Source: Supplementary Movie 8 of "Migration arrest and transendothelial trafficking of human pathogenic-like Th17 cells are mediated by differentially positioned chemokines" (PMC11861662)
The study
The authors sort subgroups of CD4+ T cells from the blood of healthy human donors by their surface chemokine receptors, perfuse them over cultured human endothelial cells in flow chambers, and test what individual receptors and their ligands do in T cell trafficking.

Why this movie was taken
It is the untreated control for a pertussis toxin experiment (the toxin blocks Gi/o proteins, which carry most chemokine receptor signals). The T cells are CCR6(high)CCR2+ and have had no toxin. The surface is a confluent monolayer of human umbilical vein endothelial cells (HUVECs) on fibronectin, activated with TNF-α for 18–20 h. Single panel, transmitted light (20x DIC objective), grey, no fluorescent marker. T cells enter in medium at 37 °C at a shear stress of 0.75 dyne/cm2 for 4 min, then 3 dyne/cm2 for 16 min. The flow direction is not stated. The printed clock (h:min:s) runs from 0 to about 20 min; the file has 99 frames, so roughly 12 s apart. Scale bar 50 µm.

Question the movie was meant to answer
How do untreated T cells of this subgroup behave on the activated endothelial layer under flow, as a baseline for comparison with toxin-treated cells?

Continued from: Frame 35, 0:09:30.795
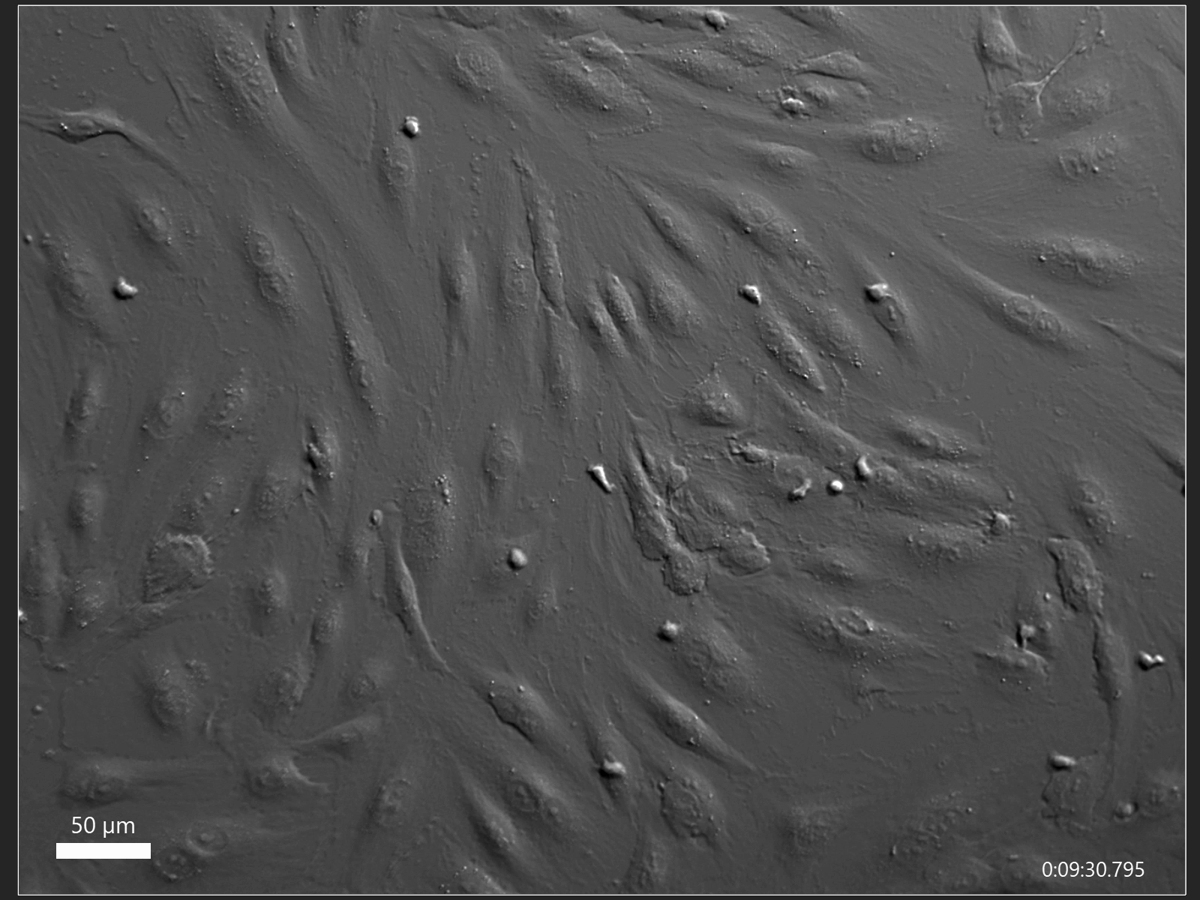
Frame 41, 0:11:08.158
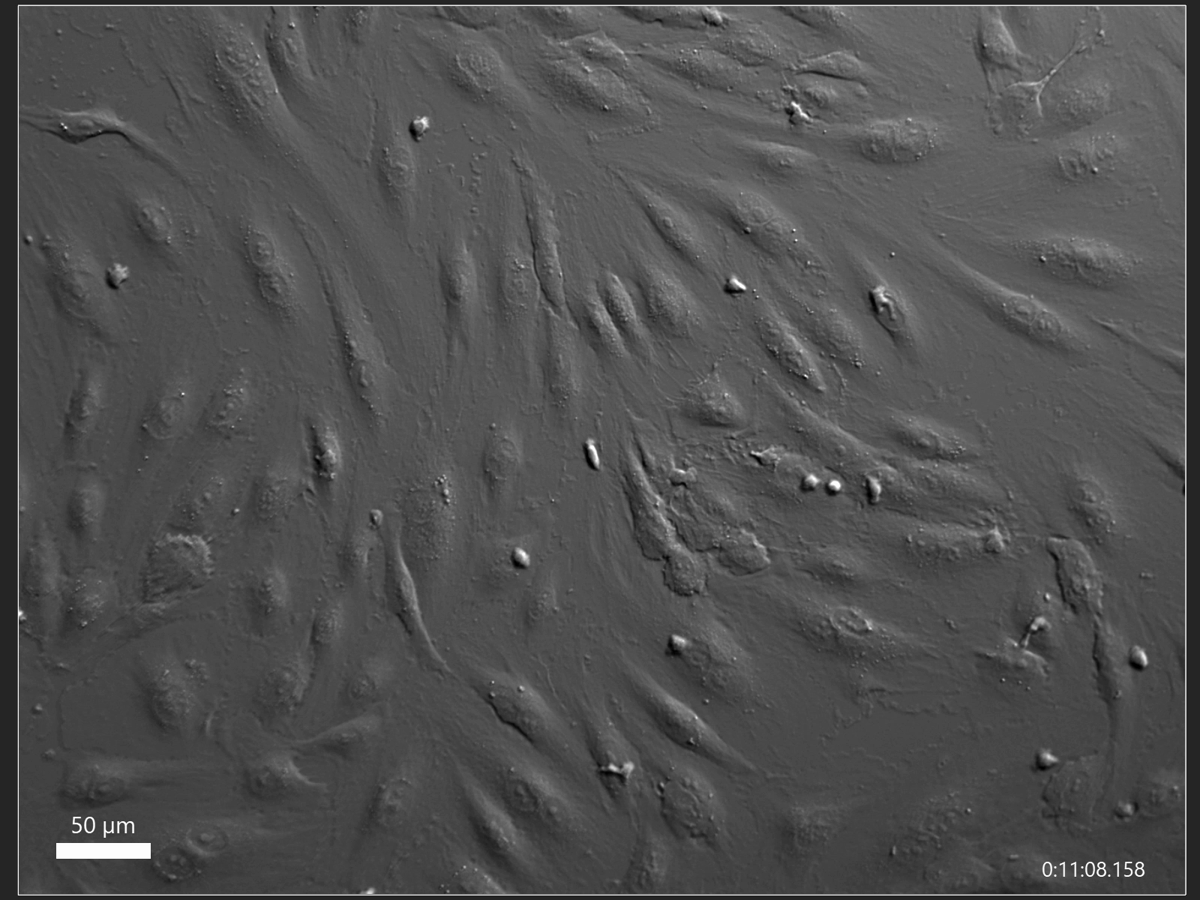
The T cells still resist 3 dyne/cm2, and their behaviour is shifting toward crawling, above the endothelium and probably below it too. All of the attached cells I can follow remain after 97 s, and several have moved roughly 9–13 µm in differing directions, which again favours integrin-based motility over drag. The rod left of the ridged endothelial cell keeps crawling away from it.

The T cell that sank into the layer beside the ridged endothelial cell keeps a low, lobed outline, reshapes, and shifts another 5 µm or so from its entry point. It is alive and motile without any refractile body, which strengthens the reading that it crossed and is now crawling beneath the endothelium.

Others flatten. A cell beside an endothelial nucleus loses its compact refractile cap from about 10:03 and spreads over the nuclear region, while the star-shaped cell near the right becomes low by about 10:19. Both could be entering the layer or simply spreading on top. The crescent cell on the central endothelium also stays low and granular. Its angular neighbour instead gathers into a compact body by about 10:19 beside the round one, so some cells still re-form on the surface.

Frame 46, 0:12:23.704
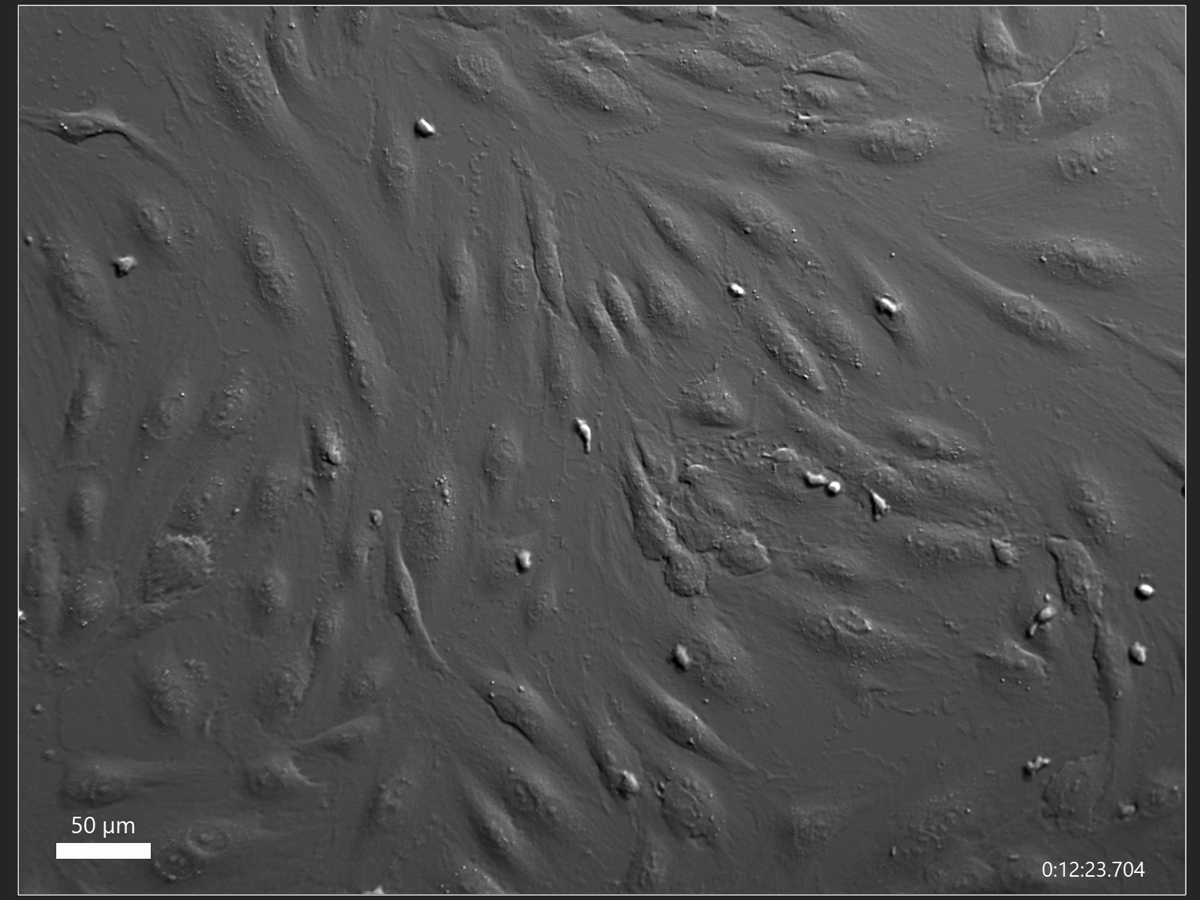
The T cells divide between low forms that persist and refractile forms that recover. The low body beside the ridged endothelial cells reshapes and shifts about another 7 µm from where its cell sank in. Steady movement excludes blebbing and fits a T cell crawling under the layer. The crescent cell on the central endothelium also creeps about 10 µm while low. The star-shaped cell near the top edge narrows between about 11:24 and 11:55 to a thin bright sliver beside a low, granular part. Its body may be slipping through slowly, but extreme flattening would look the same.

Others reverse. The cell on the nucleus right of centre regains a compact refractile body, and the branched cell at the lower endothelial edge rounds up, so both were probably only spreading on top. The rod crawls about 11 µm further from the ridged endothelial cells, now trailing a narrow tail, probably a uropod.

A round newcomer appears near the right edge by 11:55 and stays, so capture is still possible at this shear and the supply is not fully exhausted. I see no clear detachment.

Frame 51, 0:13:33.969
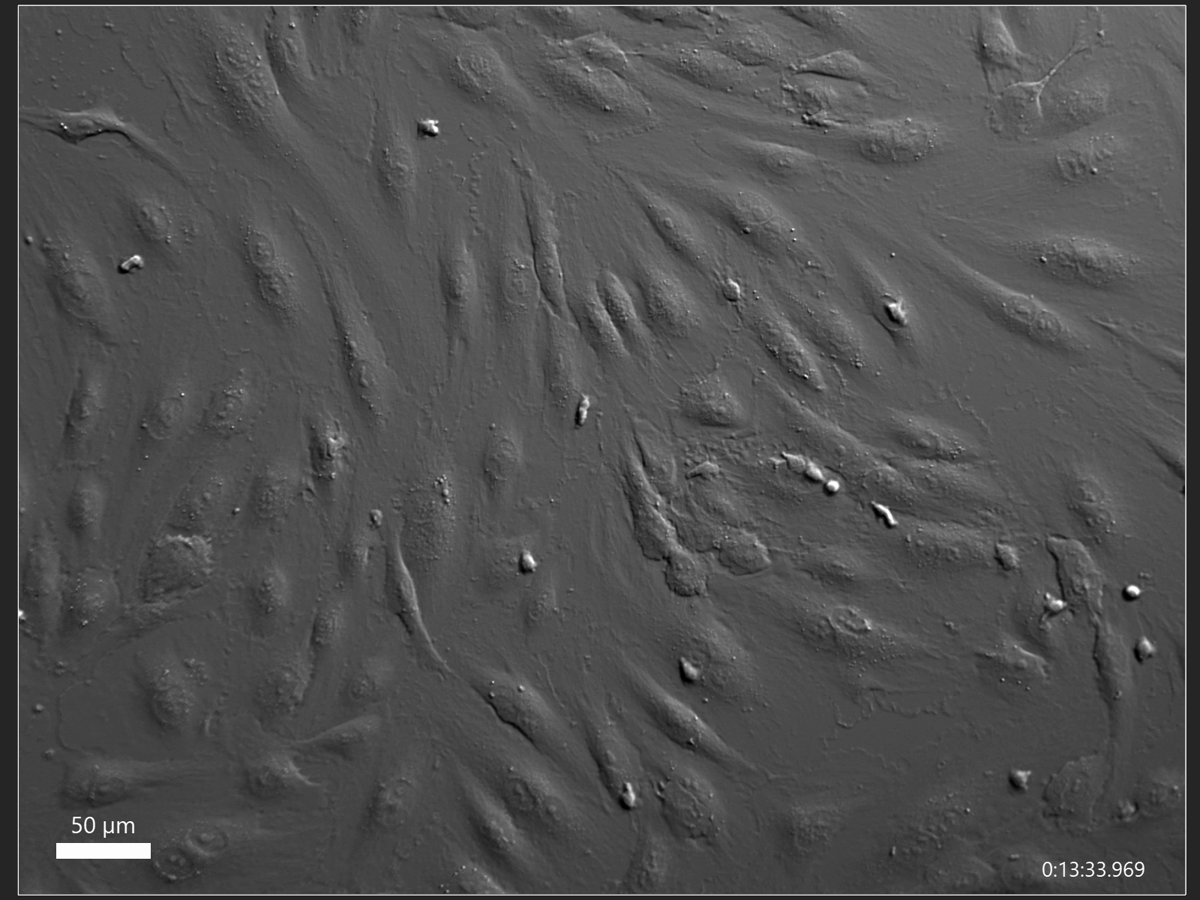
The attached T cells keep crawling and reshaping. None visibly detaches or arrives in these 70 s. The rod near the ridged endothelial cells keeps moving and advances another 13 µm or so, about 11 µm/min. That steady course suggests stable front-to-back polarity, probably maintained by actin at the front and tail release behind. By contrast, the low body beneath the ridged endothelial cells shifts only about 2 µm, as expected if it is confined under the layer. The star-shaped cell near the lower right becomes compact as it moves about 11 µm, and the forked central cell draws into a rod.

The low crescent cell catches up with the angular and round cells on the central endothelium, so three T cells now sit end to end.

The top-edge crossing candidate loses most of its remaining bright points and stays a low trace. That fits a body largely under the endothelium, though extreme flattening still fits. A round cell above the centre dims by about 13:20, probably starting to flatten.

The round newcomer creeps about 7 µm along the flow axis without visibly polarising, in the direction that captured cells slid earlier. That fits slow downstream drag, so its arrest is not yet complete.

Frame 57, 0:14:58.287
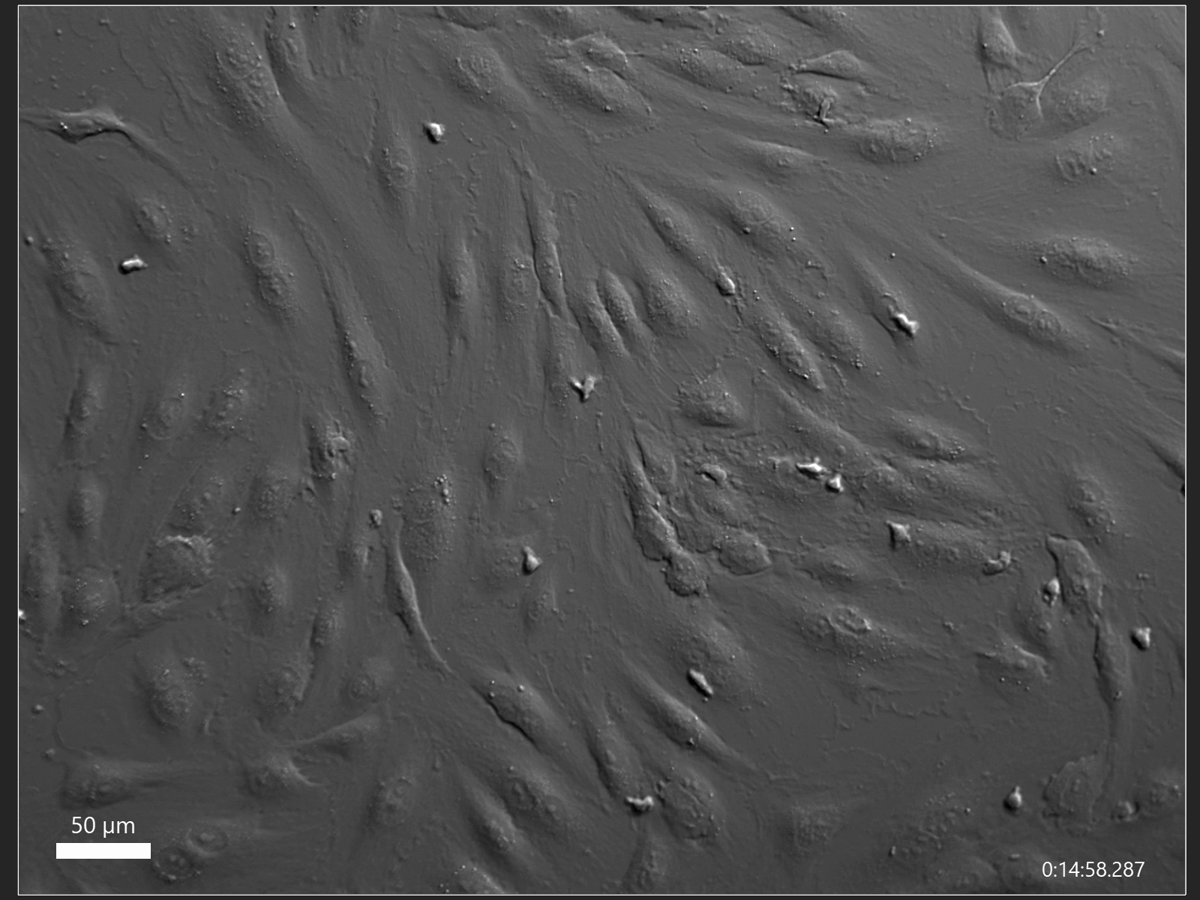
The inflamed endothelium loses one weakly held T cell while the polarised ones crawl on. The round newcomer near the right edge slips about 11 µm along the flow axis between 13:48 and 14:02, still round and refractile, and is gone by 14:16. A sudden slide and then loss means drag beat its grip. It never polarised, so its integrin bonds probably never strengthened enough for this shear, whereas the neighbouring attached cells hold.

Crawling cells rework their front and rear. The rod right of centre draws into a teardrop with a narrow tail by 14:16, then becomes compact by 14:44 about 13 µm further on, as if the tail was released and pulled in. The rod leaving the ridged endothelial cells travels about 13 µm another way but ends forked, so its front has probably split. The long-round central cell turns angular by 14:58, a late start to polarisation.

The top-edge candidate takes a branched profile but stays low, without a refractile body, so it is motile and still possibly under the layer. The low body beside the ridged endothelial cells moves on about 7 µm, as expected of a T cell crawling beneath the endothelium.

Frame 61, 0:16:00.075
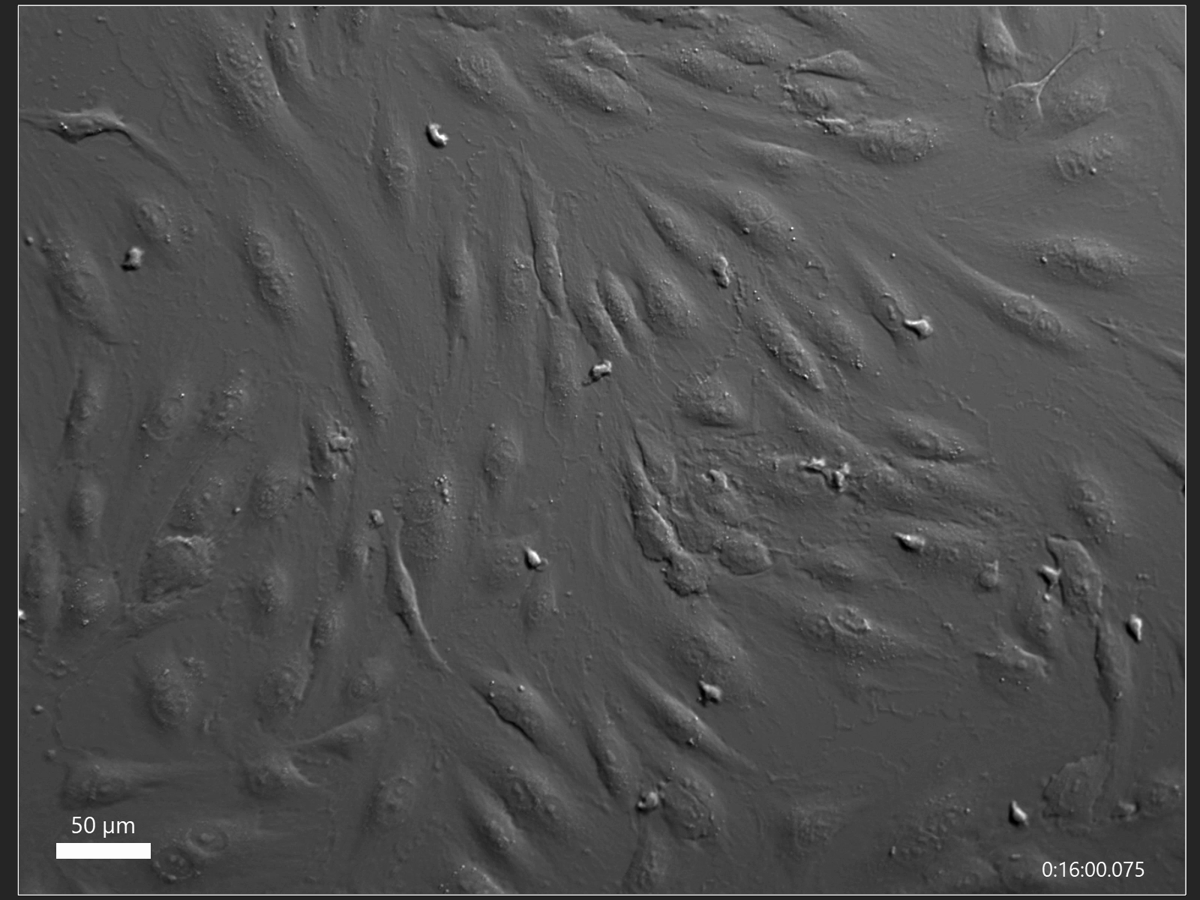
The attached T cells keep their grip and keep crawling, while the low ones stay low. None visibly arrives or detaches in these 62 s.

The forked cell that had left the ridged endothelial cells settles on one front. By 15:28 it has a leading body and a narrow tail, and it ends about 13 µm further on. Competing protrusions have probably given way to one actin-rich front, with the other side pulled in as a uropod. The angular cell right of centre likewise becomes a teardrop while moving about 9 µm. Other cells shift roughly 8–9 µm in different directions, again favouring motility over drag.

The cell near the right-hand endothelial edge, flat since about 10:20, loses its last bright points between 15:13 and 15:44 and becomes a low, rounded trace. That looks like the end of a slow entry into the layer, though flattening on top is not excluded. The top-edge candidate has changed from a branched to a low, elongated form, so it remains unresolved. The clustered central cells extend processes and touch by 15:44, where a dark groove opens between them, perhaps a parted endothelial border.

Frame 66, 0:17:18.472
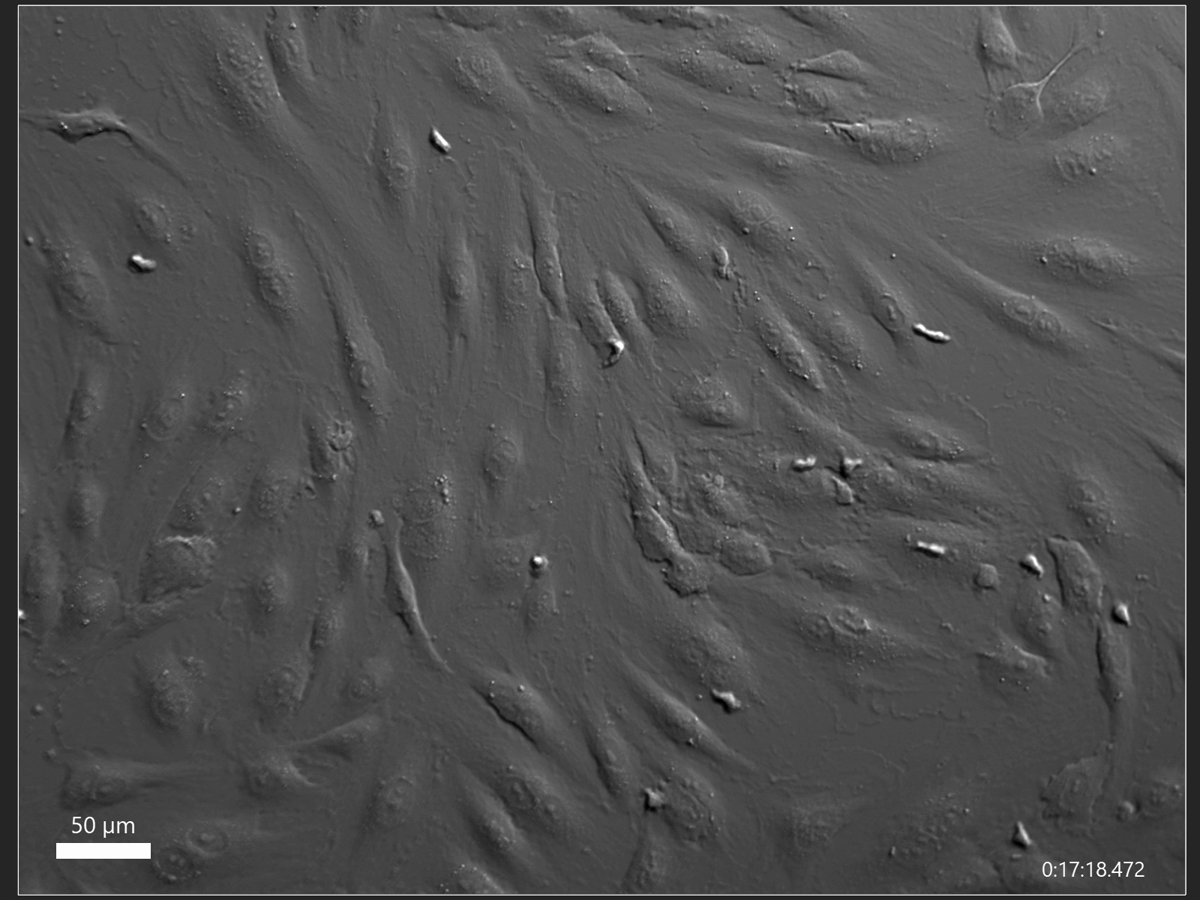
The T cells remain firmly attached and motile, and the central cluster sorts itself into separate bodies. By about 16:47 a small refractile part and a low, smooth-edged body lie on either side of a narrow waist, to the right of a third, refractile cell. The low body grows through 17:02. Three T cells had converged here and three bodies are now visible, so the waisted pair is more likely two touching cells than one cell dividing across the layer. The low one sits where the round cell was and has probably begun to sink in, or it is the already low crescent cell coming out from under its neighbours.

The cell left of centre spreads a low rim beside its shrinking bright body from about 16:00, as an early crossing would.

The candidate near the right-hand endothelial edge stays low and rounded, without the rebound seen in other cells, which favours a position under the layer. The top-edge candidate is still low and elongated, and shifts about 8 µm.

Elsewhere, several cells draw into rods and crawl roughly 8–13 µm in differing directions. Two near the right-hand ridged endothelial cell move different ways, one toward it and one away. None visibly arrives or detaches, so integrin adhesion still withstands the shear.

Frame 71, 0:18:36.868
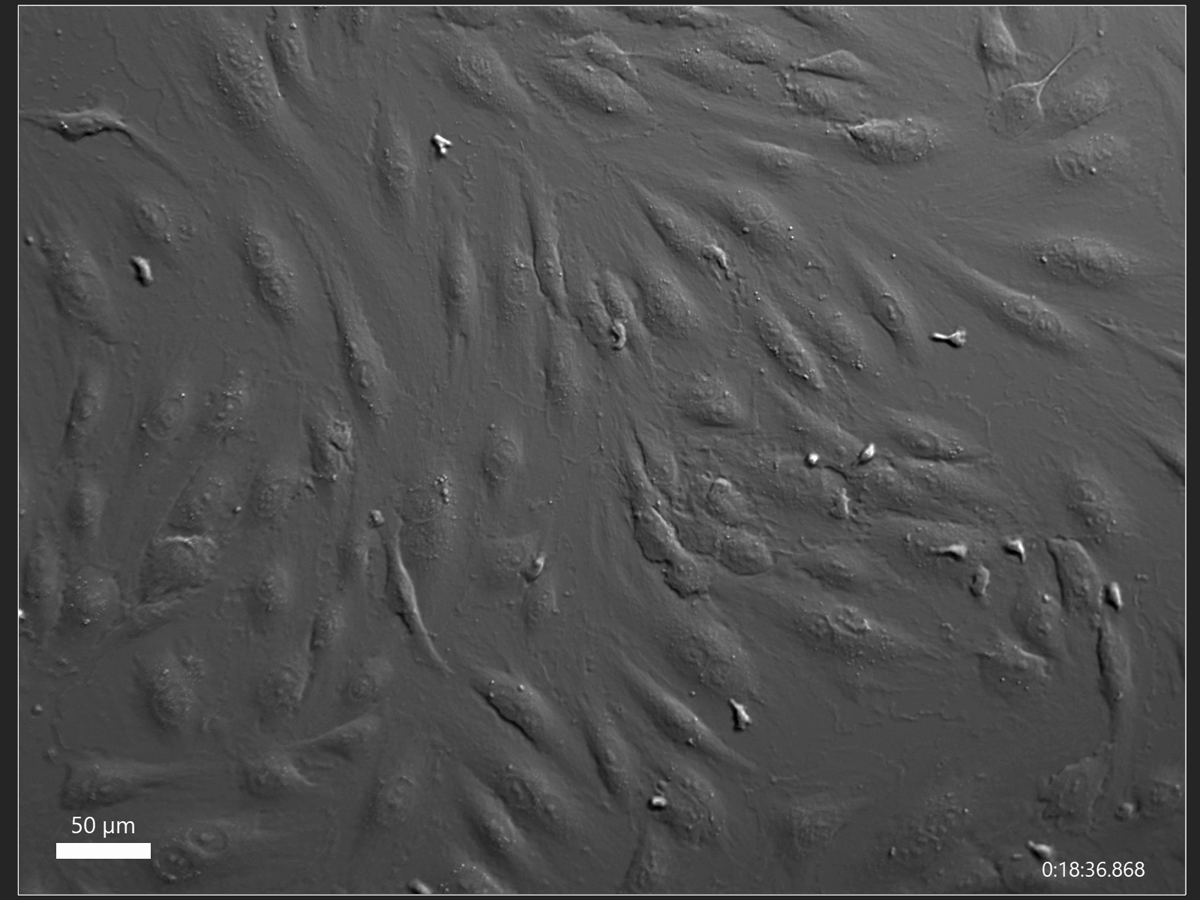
More T cells are becoming low while staying motile, as expected if some are moving beneath the endothelium. The cell near the right-hand endothelial edge has now been low for about eight minutes, yet turns from rounded to ragged and elongated from about 18:05. It is alive and remodelling rather than lost, and probably under the layer, although flattening on top still fits.

The central pair separates. The refractile cell moves about 11 µm away as a teardrop, while the low one becomes star-shaped and shifts the other way, so they behave as independent cells.

Two other cells change by 18:05. The one left of centre loses its bright body over about a minute, leaving a thin curve on a low rim, a likely crossing. The one between the upper-central endothelial cells becomes a low, ring-like form after moving roughly 9 µm.

Several refractile cells still crawl about 10–14 µm in differing directions, one with a newly forked end. I see no clear detachment, so integrin grip persists. A cell newly visible at the lower edge may simply have crawled into view.

